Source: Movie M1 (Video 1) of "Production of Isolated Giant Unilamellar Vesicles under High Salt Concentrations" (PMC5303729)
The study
A methods paper comparing ways of making giant unilamellar vesicles (GUVs, cell-sized lipid bilayer vesicles used as model membranes) in different solutions. There are no cells; the vesicles are synthetic. In electroformation, a dried lipid film on conductive electrodes swells into vesicles under an alternating (AC) electric field.

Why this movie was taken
It belongs to the part on voltage and frequency protocols. DOPC vesicles were formed on glass coated with indium tin oxide (ITO, the flat transparent electrode) in 300 mM sucrose, and an AC field of 2 Hz and 3 Vpp was then applied. Single panel, greyscale wide-field fluorescence (532 nm excitation, 60x or 30x oil objective). The signal is labelled lipid: the paper's stated mixture is DOPC with 0.02 mol-% Atto532-DOPE, although the movie caption does not repeat the dye. 101 frames; frame interval, duration and scale are not given, and no clock or scale bar is visible in the first and last frames.

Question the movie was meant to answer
How, if at all, do vesicles on the electrode behave while a low-frequency AC field is applied?

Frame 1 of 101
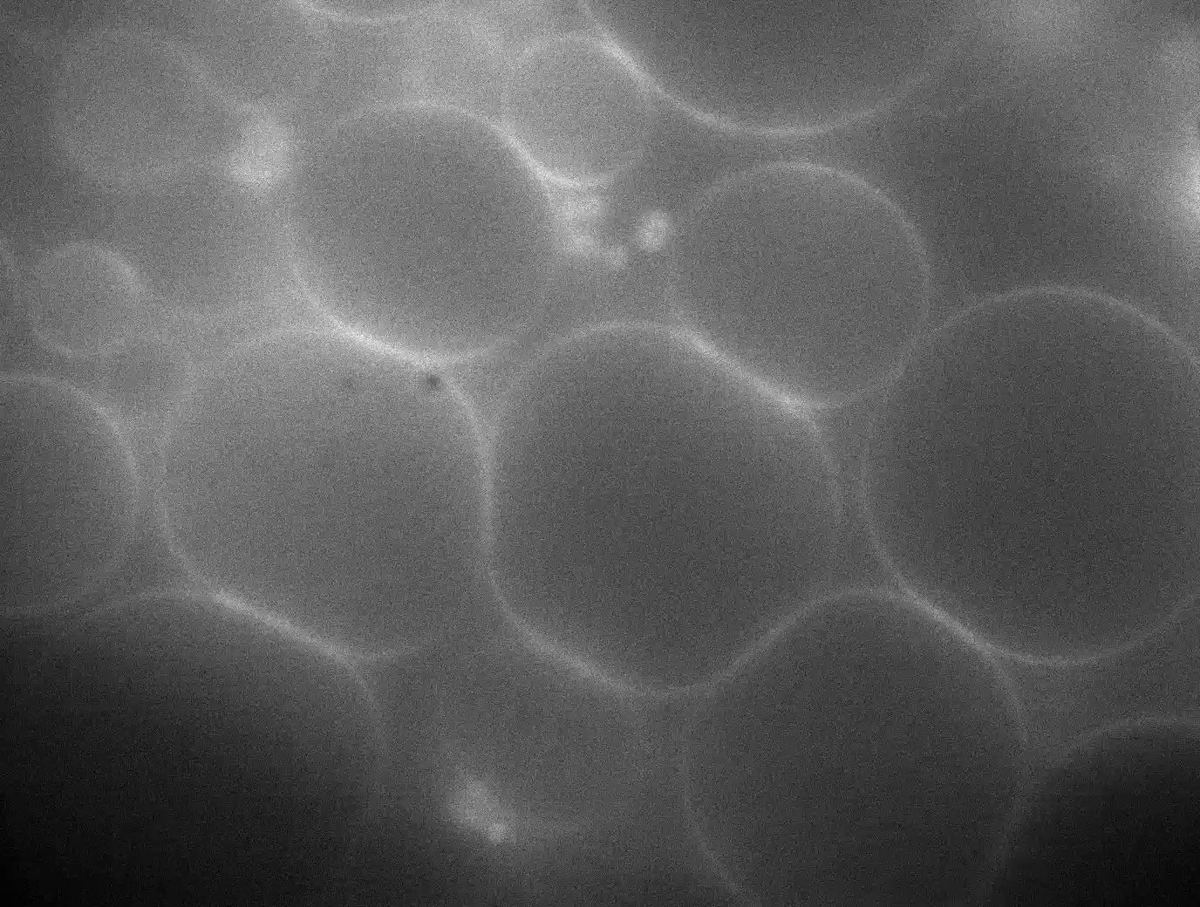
The membranes here are DOPC bilayers, each a fluid sheet two lipids thick closed around 300 mM sucrose. They formed as water swelled a dried lipid film on ITO, the AC field helping the layers separate, bulge and fuse into larger vesicles. DOPC is fluid at room temperature, so these shells can bend and flow but stretch very little. An intact bilayer is also a good insulator, and at 2 Hz it has time to charge in each half-cycle. The field between flat electrodes should run roughly perpendicular to the ITO, and could deform vesicles, drive electroosmotic flow along them or loosen them from the electrode. The movie tests whether 2 Hz, 3 Vpp does any of this.

At this moment the vesicles form a crowded layer, with smooth, taut-looking outlines that are round where free and flattened where neighbours press together. The labelled lipid is brightest along several of these contacts, probably because two membranes lie side by side or overlap in depth; a shared, fused wall is not needed to explain it. Compact bright clumps between vesicles are probably unswollen lipid or clustered small vesicles. The interior haze likely includes out-of-focus membrane. One still frame cannot show movement or how firmly the vesicles are attached.

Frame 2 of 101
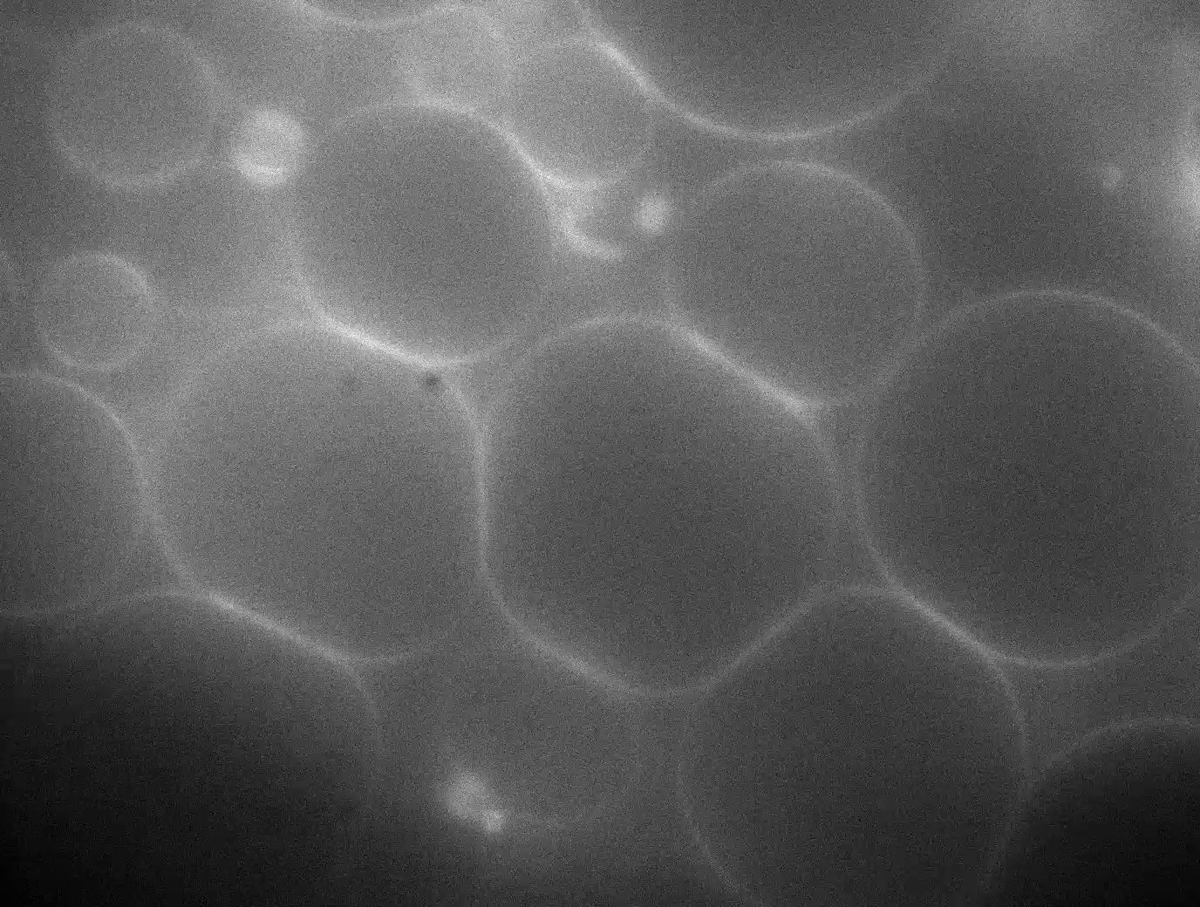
The vesicle layer has shifted slightly while staying packed, most simply through a change in its height relative to the focal plane. Several small vesicles near the upper left now show crisp rims, another outline emerges above the large vesicle beside them, and a faint one sharpens near the lower clump. Larger vesicles move only a little and not all the same way: the leftmost one now presses against its neighbour, closing a narrow gap, while the small vesicle above it moves the opposite way to the central one. Sideways stage drift alone would not do this. Vertical motion driven by the field, perhaps by electroosmotic flow, is possible, but so is refocusing; one step of unknown duration cannot be tied to the 2 Hz cycle.

The rims stay continuous, and I see no fusion or rupture. The upper-left clump now looks like one round body, probably a small, lipid-rich vesicle, and the clump near the centre resolves into a curved membrane segment, so these are less likely to be unswollen lipid.

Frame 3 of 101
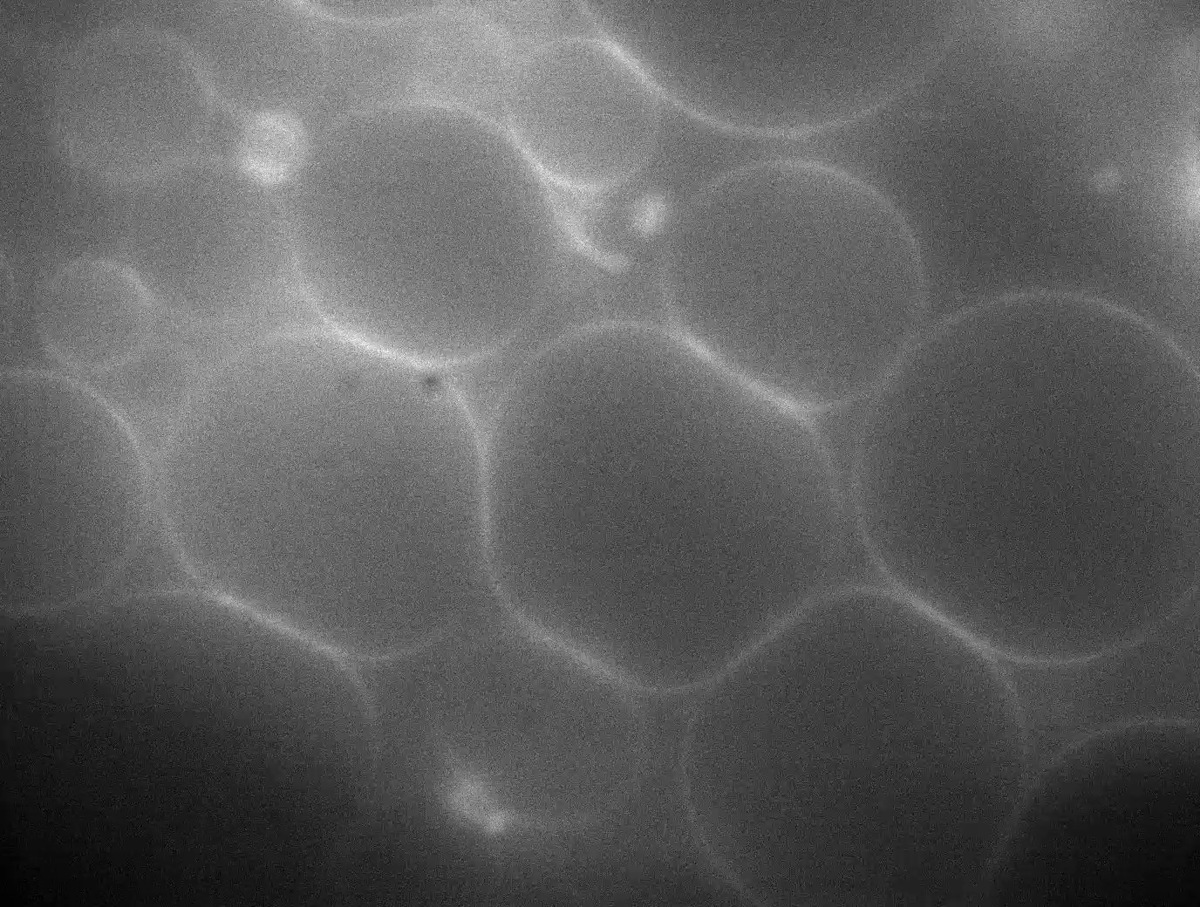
The vesicle layer has partly reversed its last shift, as expected if the membranes are moving up and down together relative to the focal plane. The small vesicles at upper left, crisp a moment ago, blur again, while the bright round body beside them keeps its clear rim, supporting its reading as a small vesicle. The left-central vesicle's upper-left edge fades and moves slightly inward, its border with the leftmost vesicle broadens, and its wall against the central vesicle shifts slightly toward that vesicle. A narrower optical slice through a curved shell could explain the retreating edge without any loss of volume.

This back-and-forth would suit a layer pumped by the alternating field, probably through electroosmotic flow, but two steps of unknown duration cannot establish a rhythm or exclude refocusing. The curved segment near the centre now looks continuous with the neighbouring contact, so it is probably part of the same membrane region. Neighbours keep their contacts, with no fusion or rupture visible.

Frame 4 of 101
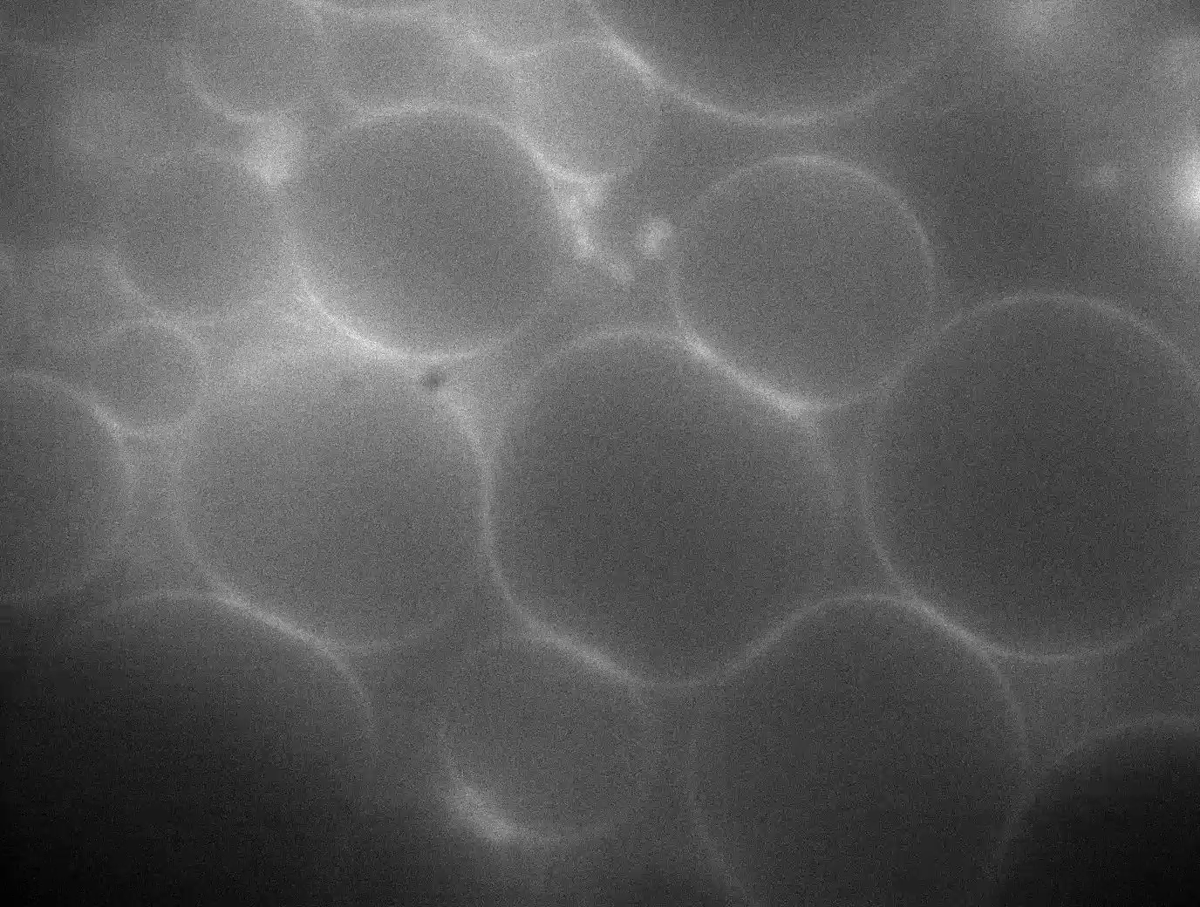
The vesicle layer shifts again, and the small vesicles now rearrange far more than their large neighbours. At upper left, outlines sharpen in new places, and a small vesicle now sits where the leftmost and left-central vesicles meet. If it is the one seen just above that spot before, it has slid by roughly its own width toward the gap. The field may be driving flow that carries small, weakly held vesicles through the spaces between packed ones, but focus could instead have reached different vesicles at another depth.

The left-central vesicle's upper and left edges fade and draw inward, opening a gap to the leftmost one. With no rupture visible, a different slice through a curved shell explains this better than volume loss. Below, a nearly complete vesicle outline emerges, with the former clump forming a crescent along its rim, probably overlapping membrane.

The curved segment near the centre breaks into irregular patches, weakening my reading of it as one continuous membrane region.

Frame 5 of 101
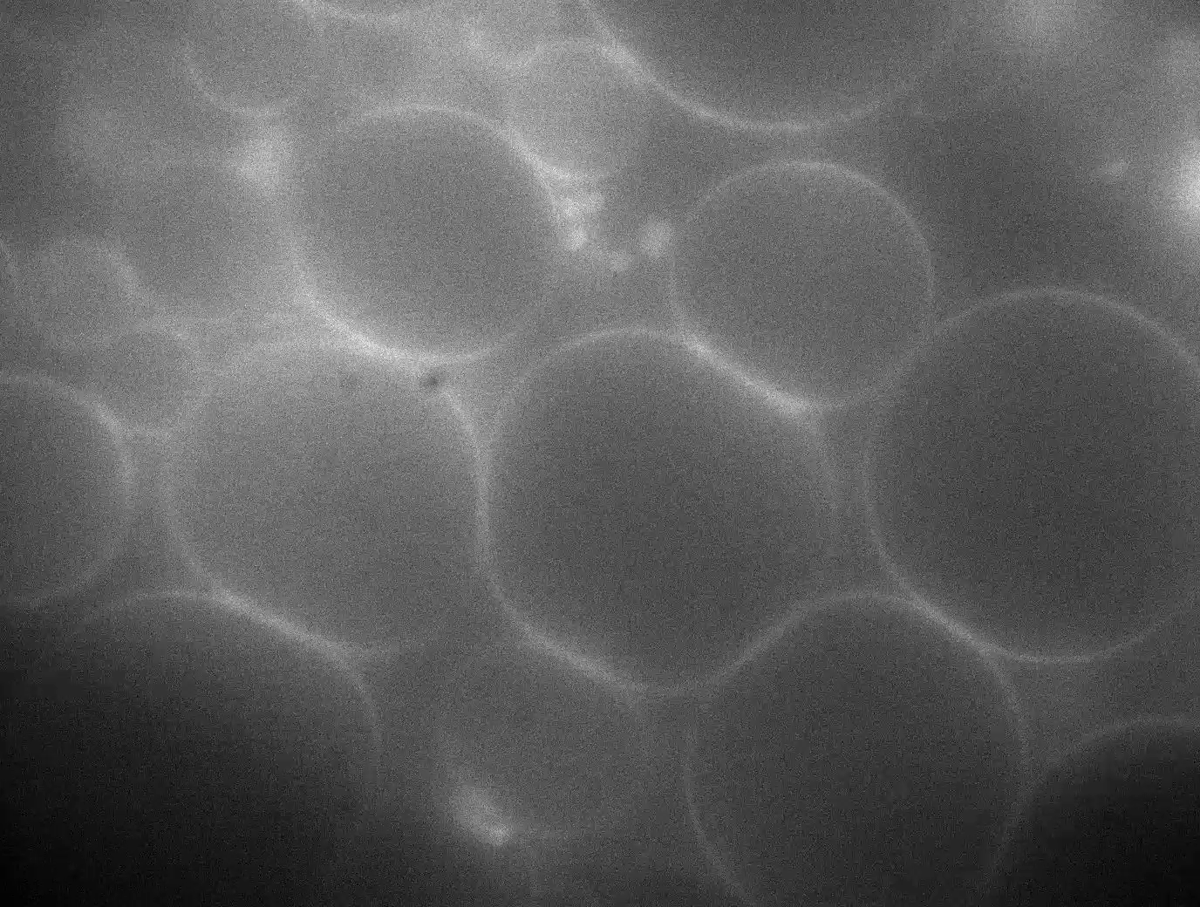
The left-central vesicle begins to recover the outline it seemed to lose: its left edge moves back slightly toward the leftmost vesicle, narrowing a gap that stays open, and its upper edge is clearer. Its wall against the central vesicle also shifts back slightly. An intact, fluid shell being shifted or reversibly deformed would do this; lasting volume loss would not. The start of a reversal fits a layer rocked by the alternating field, though refocusing remains possible and the rhythm is still unknown.

Among the small vesicles at upper left, a rounded outline appears just above the one lodged between the leftmost and left-central vesicles, which stays put but blurs. These are probably two vesicles at different heights, so my suggestion that one slid into the gap now looks less likely.

The patches near the centre now look like separate rounded bodies, probably small vesicles or lipid aggregates rather than one membrane. Below, the crescent contracts to a compact clump as the surrounding rim fades, consistent with another change of depth.

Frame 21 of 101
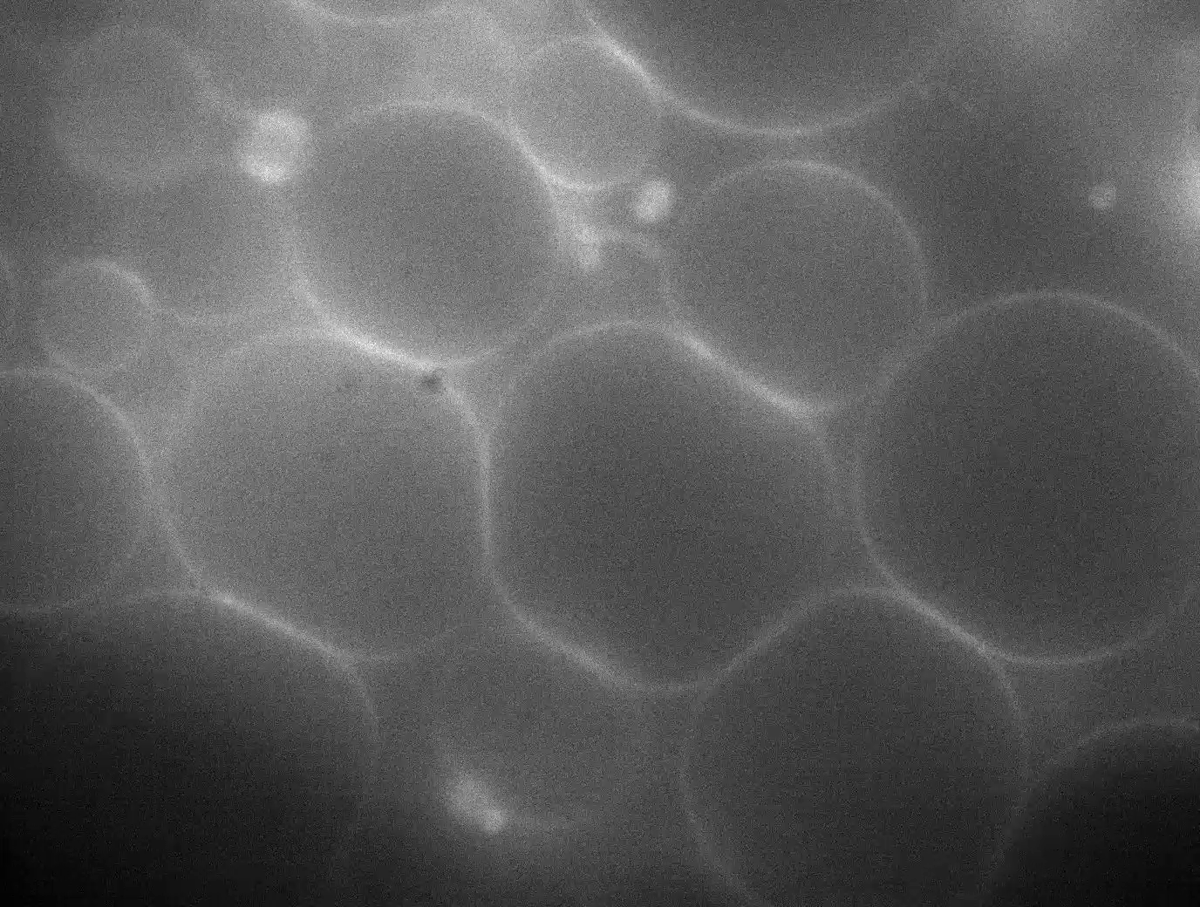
The packed vesicles keep rocking through a repeating motion, and after many cycles the layer has neither rearranged nor broken down. Such sustained repetition makes occasional refocusing an unlikely cause and favours drive by the AC field, probably through electroosmotic flow, although without a time scale I cannot match it to 2 Hz.

The large vesicles keep the same neighbours, flattened contacts and approximate sizes, with no visible fusion, rupture or detachment. Their shells therefore appear to move or deform reversibly. The leftmost vesicle again presses against the left-central one, but that gap opens and closes within a cycle, so it is not new adhesion.

The two small vesicles near that gap come into view alternately, and sometimes together, confirming two vesicles at different heights rather than one sliding. Near the centre, what I called separate bodies now includes a thin strand ending near a distinct small vesicle. It is probably a lipid tubule or chain of tiny vesicles flexing in the flow.

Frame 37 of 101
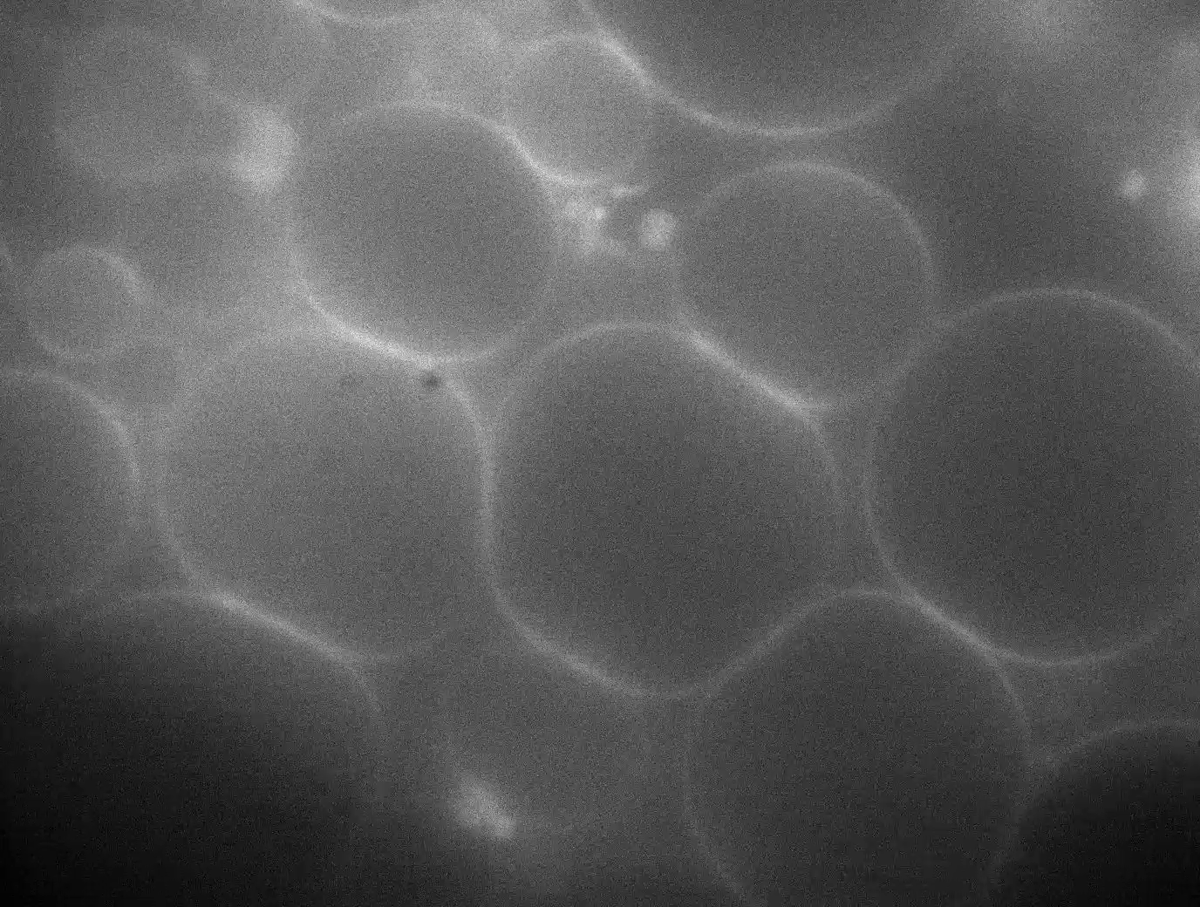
The large vesicles are still being rocked without lasting change, and after several more cycles each keeps its size, neighbours and flattened contacts, with no fusion, rupture or detachment visible. A cycle takes about 4.5 frames, which would match 2 Hz if the camera ran at roughly 9 frames per second, but that rate is not given.

Only some of the small bodies creep. Compared at the same point in the cycle, the isolated one at upper right has shifted by about its own width since the start, toward the bright out-of-focus lipid beside it. The compact vesicle near the centre stays within its earlier swing. A slight imbalance in each oscillation, probably in the surrounding flow, could ratchet loosely held lipid along, while attachment or trapping restrains the rest.

The strand near the centre alternates with a cluster of bright points within one swing, so it is better read as a tether or membrane edge with tiny vesicles or lipid aggregates at another depth than as a single tubule. Its outer end, which lay free in the gap at first, now appears to reach the rim of the round vesicle across that gap, at least in projection.

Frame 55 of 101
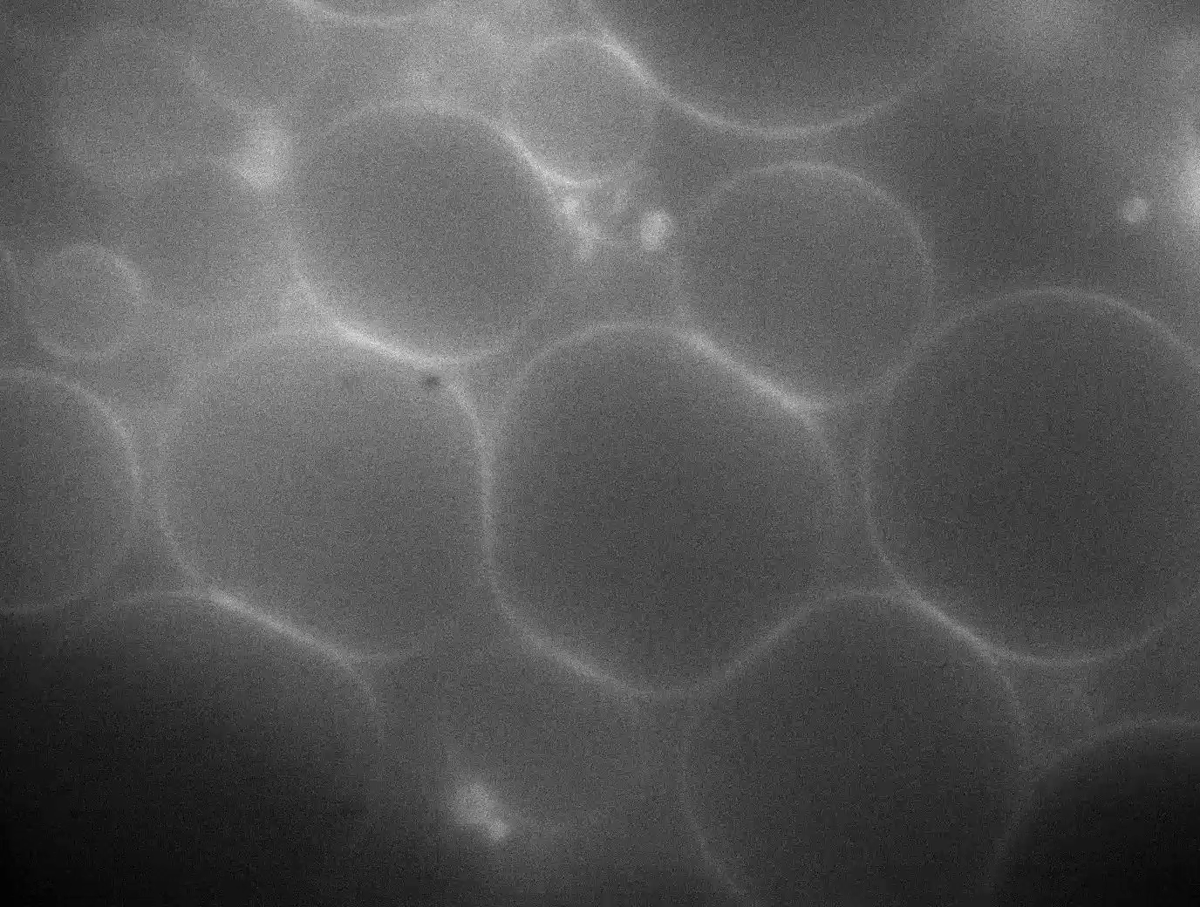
The large vesicles remain held as a packed, intact layer through four more rocking cycles, keeping their sizes, neighbours and flattened contacts with no visible fusion, rupture or detachment. Their fluid bilayers evidently tolerate this drive without lasting change on this time scale.

The small bodies are freer, but they do not share one drift. The isolated one at upper right has moved about its own width further, now toward the large right-hand vesicle, on top of its cyclic swing. The compact vesicle near the centre swings by roughly its own width yet returns to its earlier place. Local drift in loosely held lipid, and tethering or trapping elsewhere, would probably explain the difference; slow electroosmotic circulation is one possible driver.

New small lipid also comes into view. From frame 43 tiny bright particles jitter in the gap between the large right-hand vesicle and the vesicles below it, and a speck comes and goes beside the compact vesicle. Both were probably carried in by the flow or lifted into focus. In the gap beside the large upper vesicle, the beads and short strands shift and bend each cycle but stay together, suggesting a flexible, anchored lipid cluster.

